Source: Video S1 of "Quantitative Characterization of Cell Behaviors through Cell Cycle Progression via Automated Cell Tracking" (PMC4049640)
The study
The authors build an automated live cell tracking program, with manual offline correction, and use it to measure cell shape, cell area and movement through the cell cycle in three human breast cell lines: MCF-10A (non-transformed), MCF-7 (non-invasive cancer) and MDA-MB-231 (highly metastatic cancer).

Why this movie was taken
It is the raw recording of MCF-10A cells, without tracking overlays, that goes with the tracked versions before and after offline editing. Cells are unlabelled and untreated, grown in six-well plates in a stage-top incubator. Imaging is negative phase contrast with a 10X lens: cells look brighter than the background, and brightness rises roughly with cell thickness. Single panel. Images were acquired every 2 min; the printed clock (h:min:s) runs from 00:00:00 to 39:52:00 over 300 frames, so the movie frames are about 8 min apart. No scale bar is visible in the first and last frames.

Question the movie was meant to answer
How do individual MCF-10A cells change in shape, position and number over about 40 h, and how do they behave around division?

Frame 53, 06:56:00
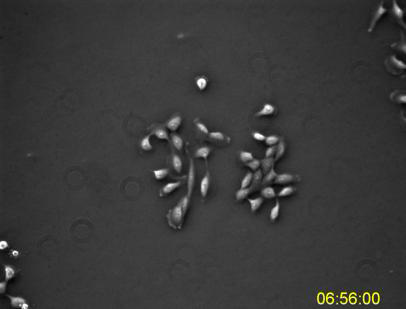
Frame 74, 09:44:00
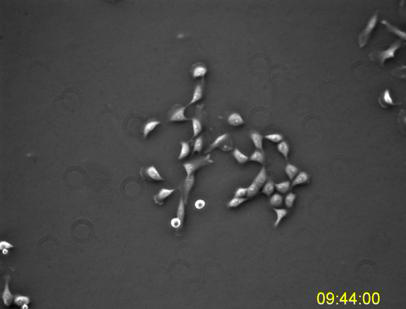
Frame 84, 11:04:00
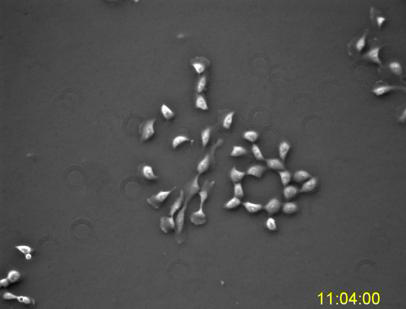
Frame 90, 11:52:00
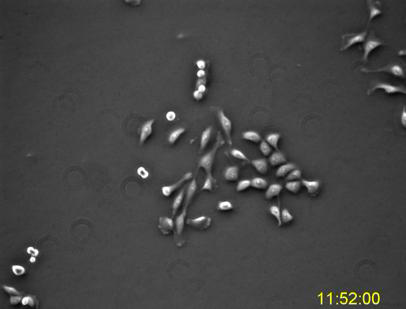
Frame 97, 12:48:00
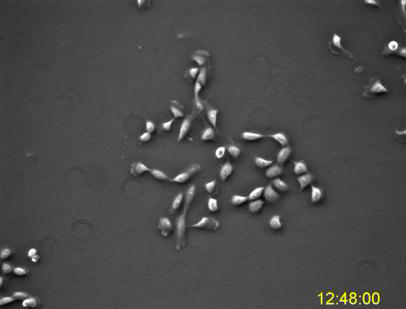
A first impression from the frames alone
Founding groups seem to breed true for shape: compact cobblestone versus spindle. Seen: as early as 05:36 the smaller group's cells are long and loosely strung while the island's are short and packed, although both border free substrate. Later the right-hand cluster becomes a cobblestone sheet, while left-hand and upper-right cells remain largely spindle-shaped. Inference: because the difference precedes crowding, density alone may not explain it. Heritable states along an epithelial-mesenchymal axis, or self-reinforcing junction strength within a group, could. Mixing after 16:00 means ancestry of late cells is not proven.

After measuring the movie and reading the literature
Two cell families drift to different shapes
In one field of ordinary human breast cells, descendants of one starting cluster mostly stayed compact, while descendants of the cells beside it became more drawn-out on average from about 10 hours on; the two sets had similar average shapes before that, and whether the later difference is inherited is not shown.

The first reader proposed that founding clusters of MCF-10A cells breed true for shape. The strictest test goes against this: the founding groups did not differ early. Around 05:36 island and left-top cells have the same axis ratio (1.75, 1.77), and over frames 35-75 island (22 tracks) and left (18 tracks) both stand at 1.63; only left-bottom cells were longer. The island was already more crowded, so a difference preceding crowding is not supported. Inheritance from individual founders within a group also found no support, though founder labels are poor.

What is seen is a later divergence. From frame 76, about 10 h, the groups separate: 1.48 against 1.77, reaching 1.51 (99 tracks) against 1.97 (83) by frames 221-300. With three to five neighbours the gap remains, 1.53 (52 tracks) against 1.95 (75). Island descendants are equally compact with few or many neighbours, and 3-11% of their tracks exceed 2. Crowding alone is a poor account. Upper-right immigrants are long; the lower-left corner group is fairly compact.

Ancestry and place are hard to part. Island-labelled tracks among left-derived neighbours stay compact, 1.50 (16 tracks) against 1.92 (92), and 3 of 3 crossers with readable island-family numbers agree. Three readable left-family crossers stand at 1.65-1.88. Against this, left cells in mostly-island neighbourhoods at frames 76-120 were as compact as island cells (1.49), and with either tracker alone the crosser gap is smaller. Both crosser sets contain label errors; island-family cells 161 and 169 are elongated. Ancestry adds nine to ten percentage points of explained variance after frame 120; about 85% stays unexplained.

The leading reading is a persistent colony-of-origin state, by inheritance or contact history, at about 45%. A regional effect of alignment or matrix is a serious rival, and alignment was not measured. Epithelial-mesenchymal or junctional causes are untested. There is one field, no replicate movie, and possibly one clone per group.

The source paper built lineages and measured axis ratio but, in the text and Figs 7, 10 and 15, never compares families or colonies; its other figure images were not opened. Confluence-dependent MCF10A shape and stable morphotypes in another breast line are in print. What may be new is the descent-resolved, density-matched divergence. Cloning each type and replating at equal density would decide.

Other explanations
1) Regional or neighbourhood effect: aligned streams, deposited matrix, substrate patch (about 30%). FOR: ancestry and position are strongly confounded; left cells in mostly-island neighbourhoods at frames 76-120 were compact (1.49); verified crossers are few. AGAINST: ancestry absorbs the neighbour term in regression; 3 of 3 readable island crossers stay compact. Alignment itself was not measured.
2) Tracking or segmentation bias (about 12%). FOR: label errors are real and may depend on shape; watershed trims protrusions in sheets. AGAINST: gap present at 76-120 when groups are still mostly separate, and survives density matching and author-contour filtering. Brightness jumps at frames 27 and 172 do not coincide with its onset.
3) Crowding or free edge alone (about 8%). FOR: island cells have more neighbours. AGAINST: the gap persists at 3-5 neighbours; island tracks at 0-3 neighbours stay at 1.47. Contact area was not measured.
4) Pre-existing clones distinct from the start (about 5%). AGAINST: equal average shape before 10 h, unless early disturbance masked it.

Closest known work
NEAREST, opened by word search: PMC4131020. Subconfluent wild-type MCF10A are more elongated, some mesenchymal in form, and become cobblestone at confluence. Same line, same two shapes. Differs: shape related to confluence, no lineage.
PMC8833404, opened by word search: MDA-MB-231 contains seven stable morphotypes, and its authors suggest underlying traits are heritable. Differs: cancer line, no descent-resolved comparison of adjacent colonies in the passages read.
Abstract only: PMC5240554, clones of one prostate cancer line differing in epithelial/mesenchymal phenotype; PMC3935944, holoclone/meroclone/paraclone colony types; PMC10160022, MCF10A morphology trajectories under perturbagens.
LEFT AS NEW: only a descent-resolved, density-matched shape difference between neighbouring MCF-10A groups in one field, arising at about 10 h.

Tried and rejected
A brightness cut-off of 90 removed half the cells and gave noisy values; replaced by 150. Reading author numbers in the separated green channel failed; numbers were read by eye where legible, with family ranges inferred from early-frame numbers, leading digits often hidden. Founder-level inheritance within a group found no support. The full left-in-island crosser set (24 tracks, 1.90) is rejected as strong evidence: at least cells 161, 168 and 169 in it carry island-family numbers and one was untracked. The island-in-left set before filtering (19 tracks) held three untracked cells and at least one probable left-family cell; filtering left 16 tracks.

